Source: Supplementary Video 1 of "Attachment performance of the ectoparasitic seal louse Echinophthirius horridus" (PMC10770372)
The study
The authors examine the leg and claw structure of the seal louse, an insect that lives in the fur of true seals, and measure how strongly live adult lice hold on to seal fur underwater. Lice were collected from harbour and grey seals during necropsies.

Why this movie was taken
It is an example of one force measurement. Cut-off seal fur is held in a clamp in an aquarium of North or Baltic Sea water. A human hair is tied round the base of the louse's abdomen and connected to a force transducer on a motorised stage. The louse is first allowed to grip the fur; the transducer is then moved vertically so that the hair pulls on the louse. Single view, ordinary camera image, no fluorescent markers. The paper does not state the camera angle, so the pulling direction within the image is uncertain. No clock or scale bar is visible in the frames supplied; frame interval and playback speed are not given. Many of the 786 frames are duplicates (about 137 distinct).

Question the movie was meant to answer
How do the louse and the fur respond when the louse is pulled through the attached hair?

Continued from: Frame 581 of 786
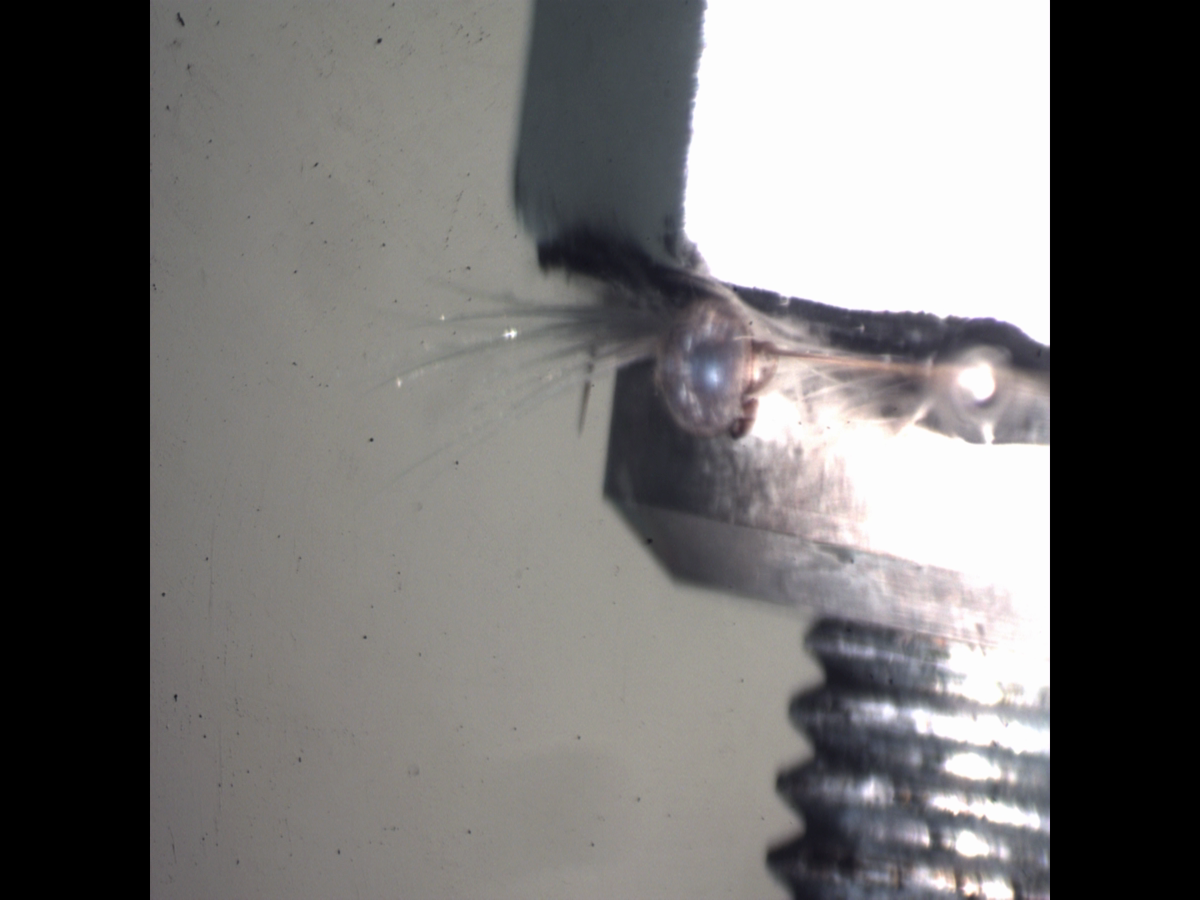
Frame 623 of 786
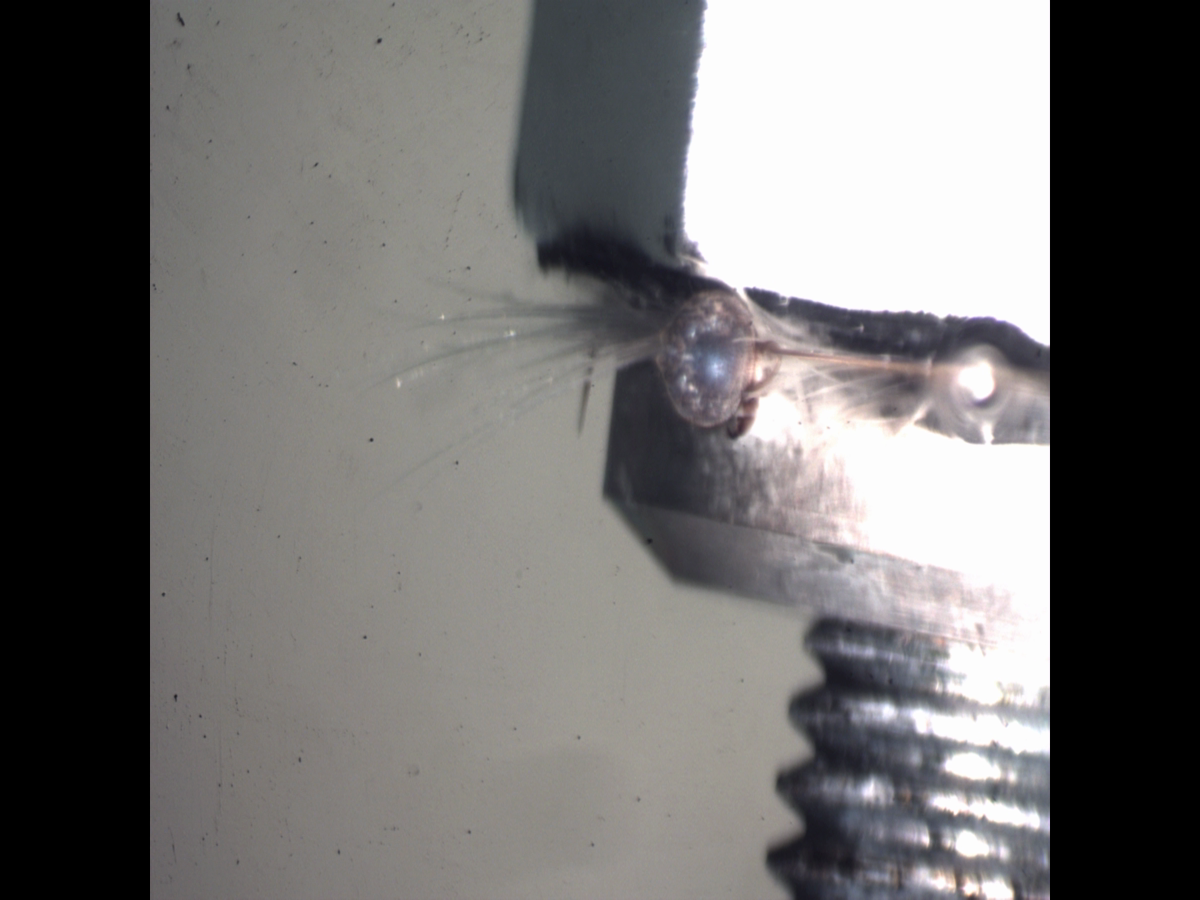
The louse still holds, and the faster yield seen at frame 581 has not run on into release: the linkage takes up the load again and the creep slows. From frame 581 to 623 the abdomen edges closer to the fur-side clamp edge in steadily smaller steps, and its bristled, flecked surface is sharp again, as expected once the motion eases.

The tether stays straight while its bead hardly moves, so the body shifts across the tether more than along it. This fits continued slow turning of the abdomen about the held end. The hooked projection moves less than the abdomen, which fits rotation better than walking.

The hairs over the louse are pressed into a tighter bend beside the body, probably because gripped hairs are pivoting or tightening, though slight slip through hidden claws remains possible. The free fan keeps its arrangement, so the disturbance is again local to the grip.

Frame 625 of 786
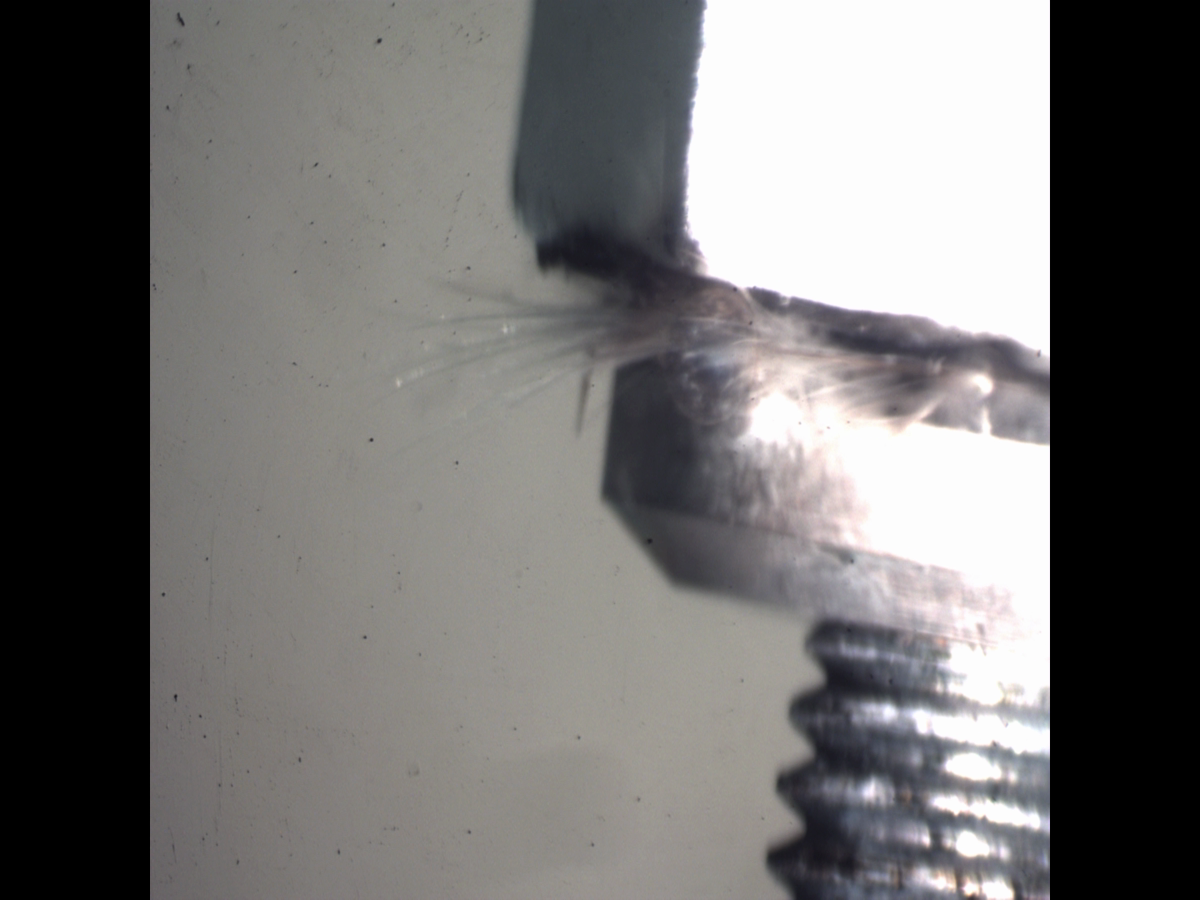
The louse's hold fails here, probably by release: after a long creep, the animal leaves its place in the fur within a single image step, about 15 playback frames. A faint, see-through trace of its abdomen remains at the old position, with the tether also faint and the hooked projection almost gone, while a dark haze lies over the base of the fan. This image probably mixes the held position with movement away, so the change was too fast to show the exit path.

The authors present this recording as an example of detachment, and such a sudden loss of position after sustained pull fits that. Pale hairs now sweep across the site the louse occupied, and the lower fan hairs fade from their old positions, so hairs probably sprang back or shifted as the load came off. Most of the fan remains, so any loss of fur was limited.

Such an abrupt end suggests that once one claw or hair gave way, the others were overloaded. Claws sliding off, hairs breaking or hairs pulling out of the clamp would look alike here.

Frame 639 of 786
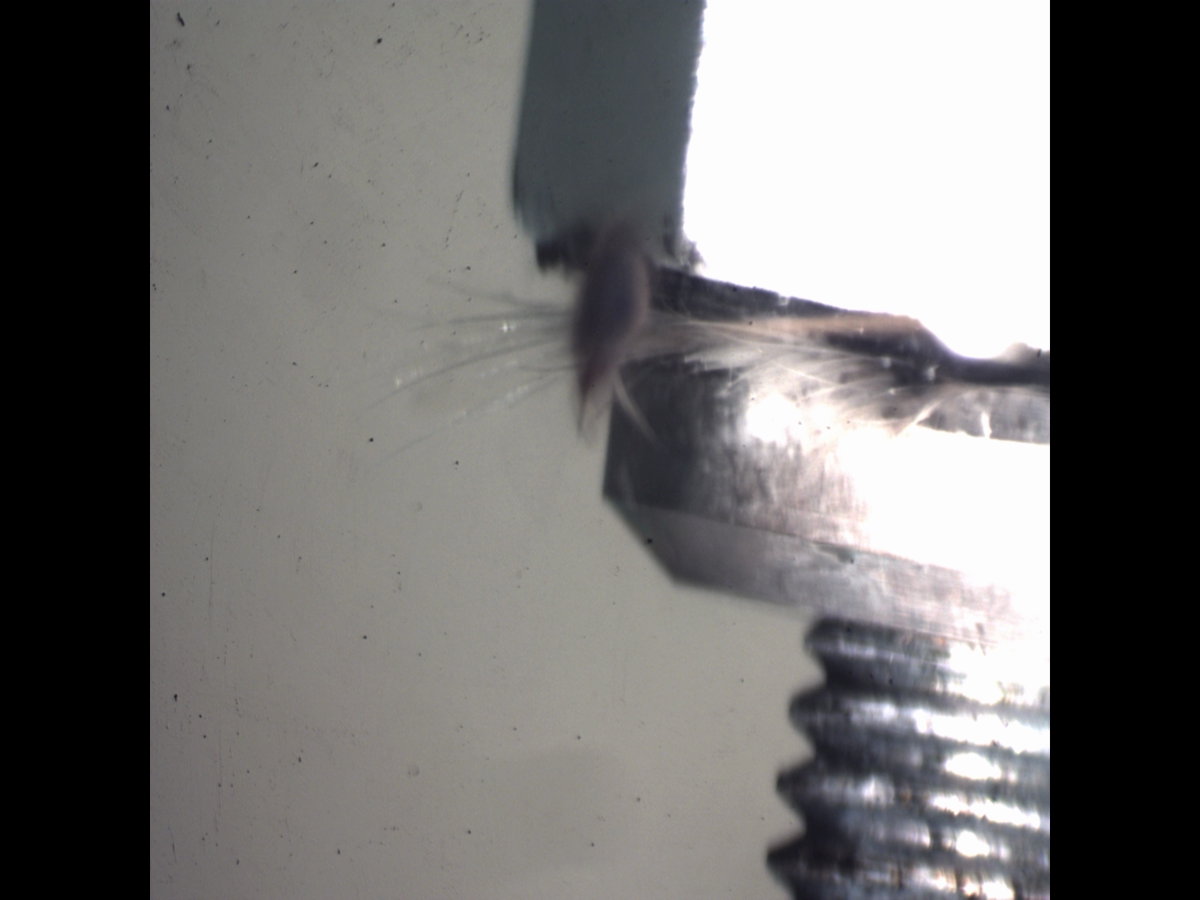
The louse has lost its place and turned over, so the loaded grip that held it has given way. Its dark, tapered body lies across the base of the free fan, with the broad abdomen now toward the upper jaw and the narrow front end pointing away from it, roughly the reverse of its posture at the start. The abdomen had been turning end-on while the front was held; once the hold went, it probably swung on past that position.

The body is blurred while the fan and clamp stay sharp, so it has probably moved in depth, and its narrow outline suggests a side view of a flattened insect. A broad, blurred tan band runs from behind the body toward the shifted bead: this is probably the tether, so the louse seems still tied on. It has moved away from the bead, as expected of a recoil or swing when stored load is released.

A pale strand projects from near the front end, with its outer end apparently free. It may be a fur hair still in a claw, which would mean that the hair broke or pulled out. The lower fan hairs stand clear again, as if unloaded. No claw contact is visible, so a remaining light link to the fur cannot be excluded.

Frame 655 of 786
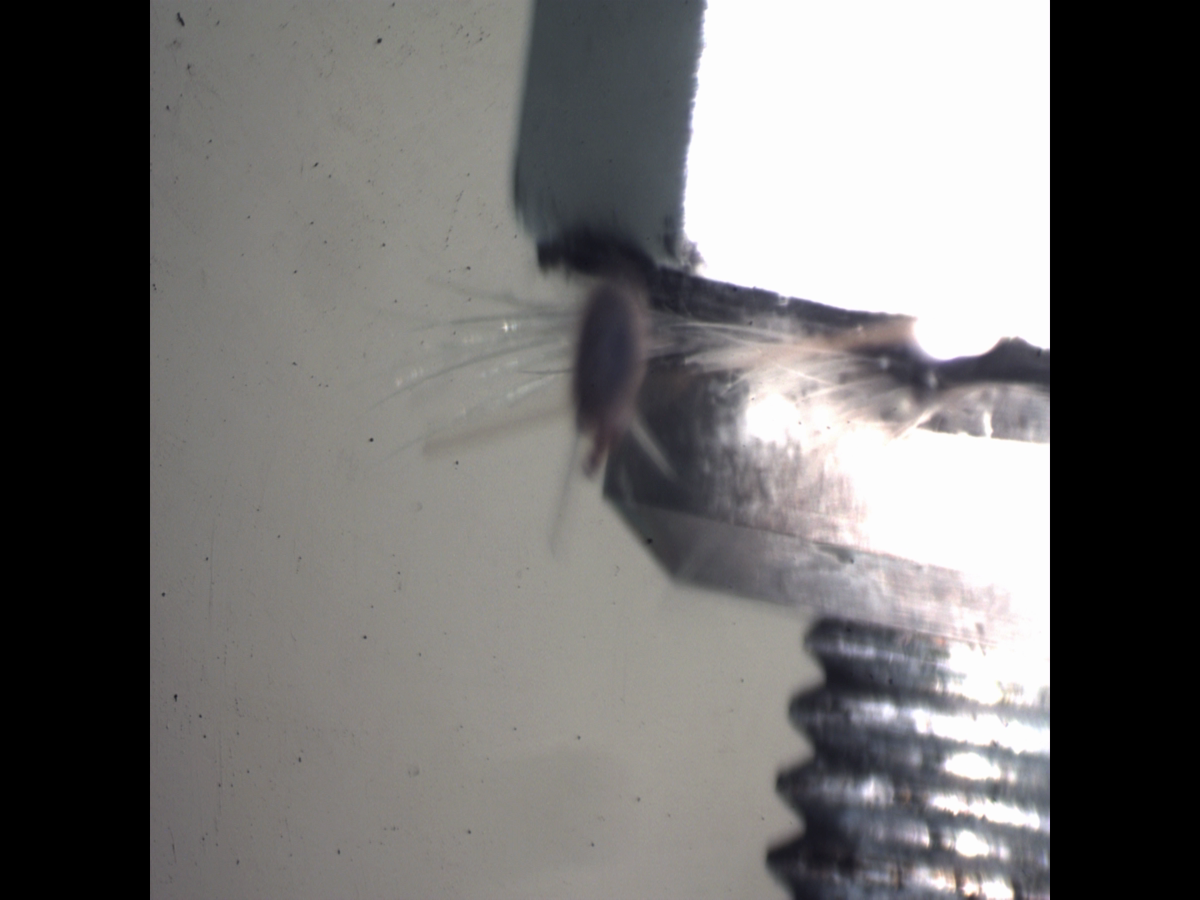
The louse now moves with what it carries rather than with the fur, which suggests that it is swinging on its tether. By frame 655 the body has moved about a third of its length away from the upper jaw, across the cut end of the clamp, while the tether's bead has moved back toward it. A taut tow would not bring the two together, so recoil or a swing in depth is more likely than a fresh failure of grip.

The tapered end resolves into reddish projections, probably legs and the front of the body. A pale strand beside the clamp has travelled with the legs by a similar amount, and its outer end lies free. A second, thinner pale strand trails from the same region. These are probably fur hairs still in the claws or caught on the legs, either broken or pulled from the clamp. A thick, blurred strand points away from the bead and is probably the tether's loose end.

The blurred tan band on the other side is the tether running to the bead, so its shift says nothing about the held fur. Most of the free fan stays put. A light, hidden link to rooted hair cannot be excluded.

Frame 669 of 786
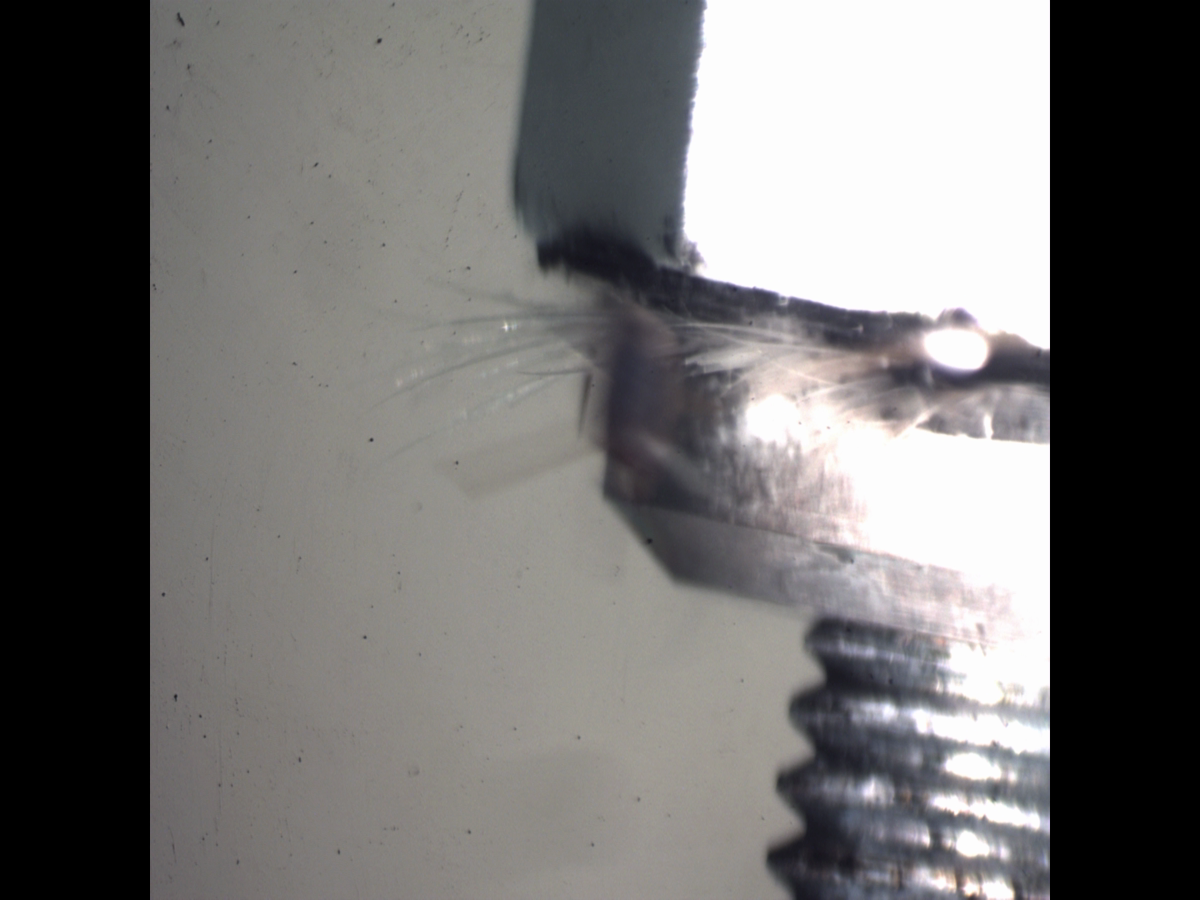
The louse moves on as a unit with its tether, so its hold on the rooted fur is probably lost. By frame 669 its body has shifted sideways across the clamp face and is smeared enough for the clamp edge to show through. The tether's loose end appears twice, so this image records travel between two positions.

The loose end and the pale strand at the legs move and blur with the louse, supporting the view that one is tied to it and the other is held by or caught on its legs; the thinner strand is lost from view. The bead at the far end of the tether moves the same way. The free fan barely responds, so its hairs probably carry little or no load.

The simplest reading is a louse swinging on its tether with at least one fur hair still in its grasp. A few hidden rooted hairs could still restrain it lightly, but none is seen stretched between legs and clamp.

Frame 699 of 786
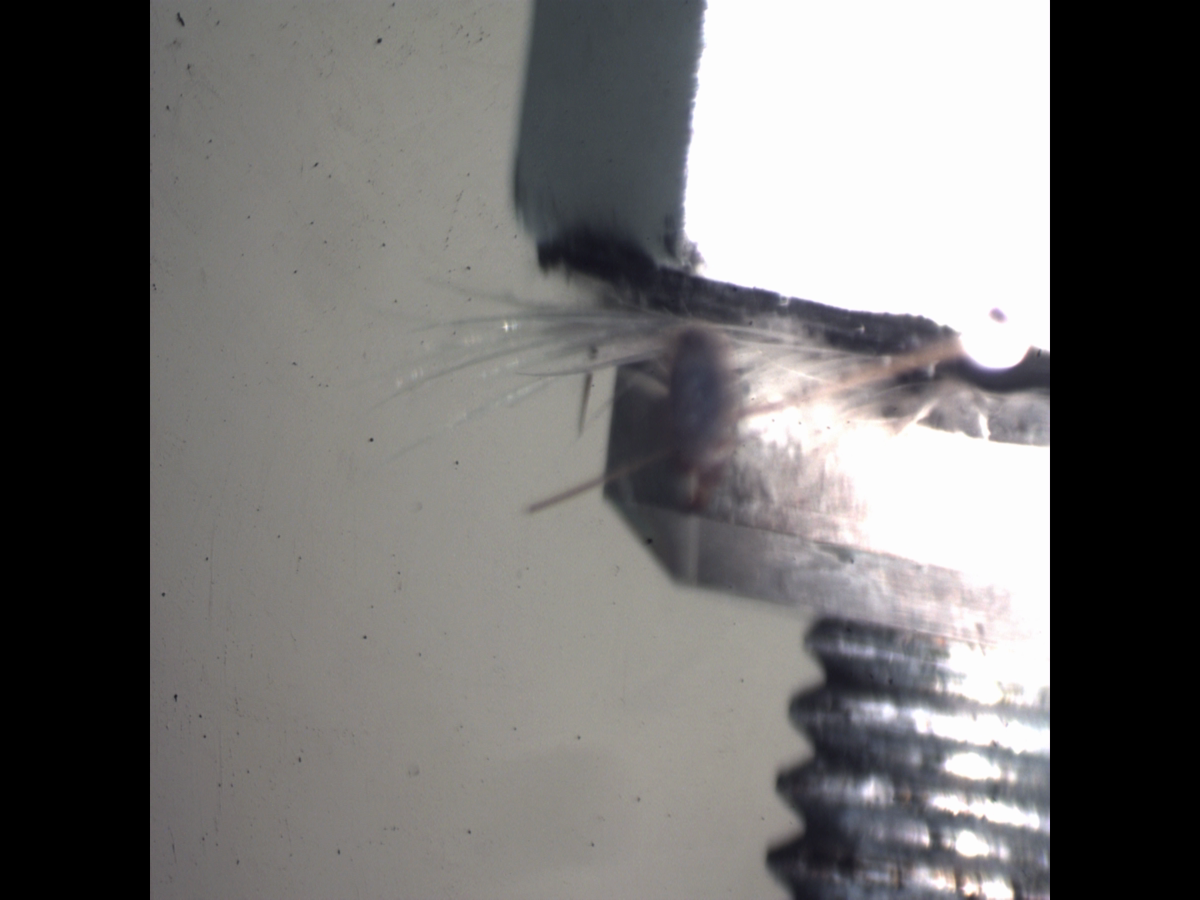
The louse is now carried by its tether rather than held by rooted fur. It moves a little by frame 684 and farther across the clamp face by frame 699. The tether's loose end travels by a similar amount, and the bead moves the same way but less far, so the body is being drawn along and is probably also swinging toward the bead. The tether crosses the body near the reddish end, where a knot at the base of the abdomen would lie, and now shows as one line from the loose end, across the louse, to the bead.

The reddish projections, probably legs and front end, point away from the fan, and no hair is seen stretched between them and the clamp. The fan barely responds. A pale strand stays with the legs and hangs straight below them by frame 699; it is probably a hair still clasped by a claw, which would mean that this hair broke or pulled out while the claw kept its grip. Entanglement with the legs would look similar. A hidden, lightly loaded hair could still be attached, and no active leg movement is resolved.

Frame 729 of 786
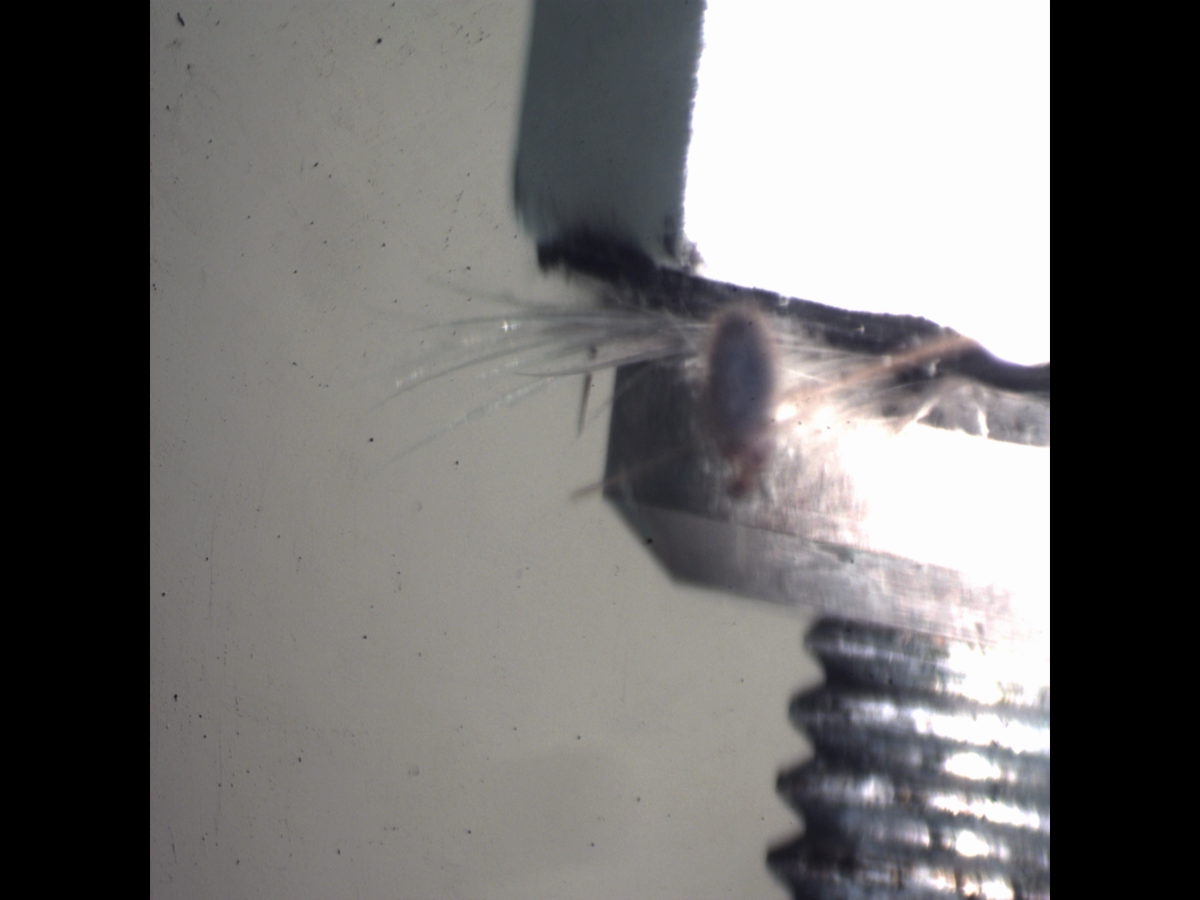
The louse is being towed, which strengthens the view that rooted fur no longer holds it. It shifts across the clamp face in each new image of this interval, at frames 714 and 729, so the movement is probably continuous rather than stepwise. Over the whole interval the body and the tether's loose end travel the same way by a similar amount, as expected if the pull carries louse and knot together.

The abdomen is smeared at frame 719 and clears to a slightly broader oval by frame 729. Most of that change is motion blur, so any roll is small. The reddish legs or front end look spread in the smeared image and compact afterwards, which is likewise no proof of active clasping.

The pale strand below the legs is fainter, but has moved across the lower jaw as far as the louse has. It is therefore carried by the animal, not rooted in the clamp, and fits a hair still held in a claw. The free fan stays in place, and no hair visibly tightens between legs and clamp; a hidden, lightly loaded hair remains possible.

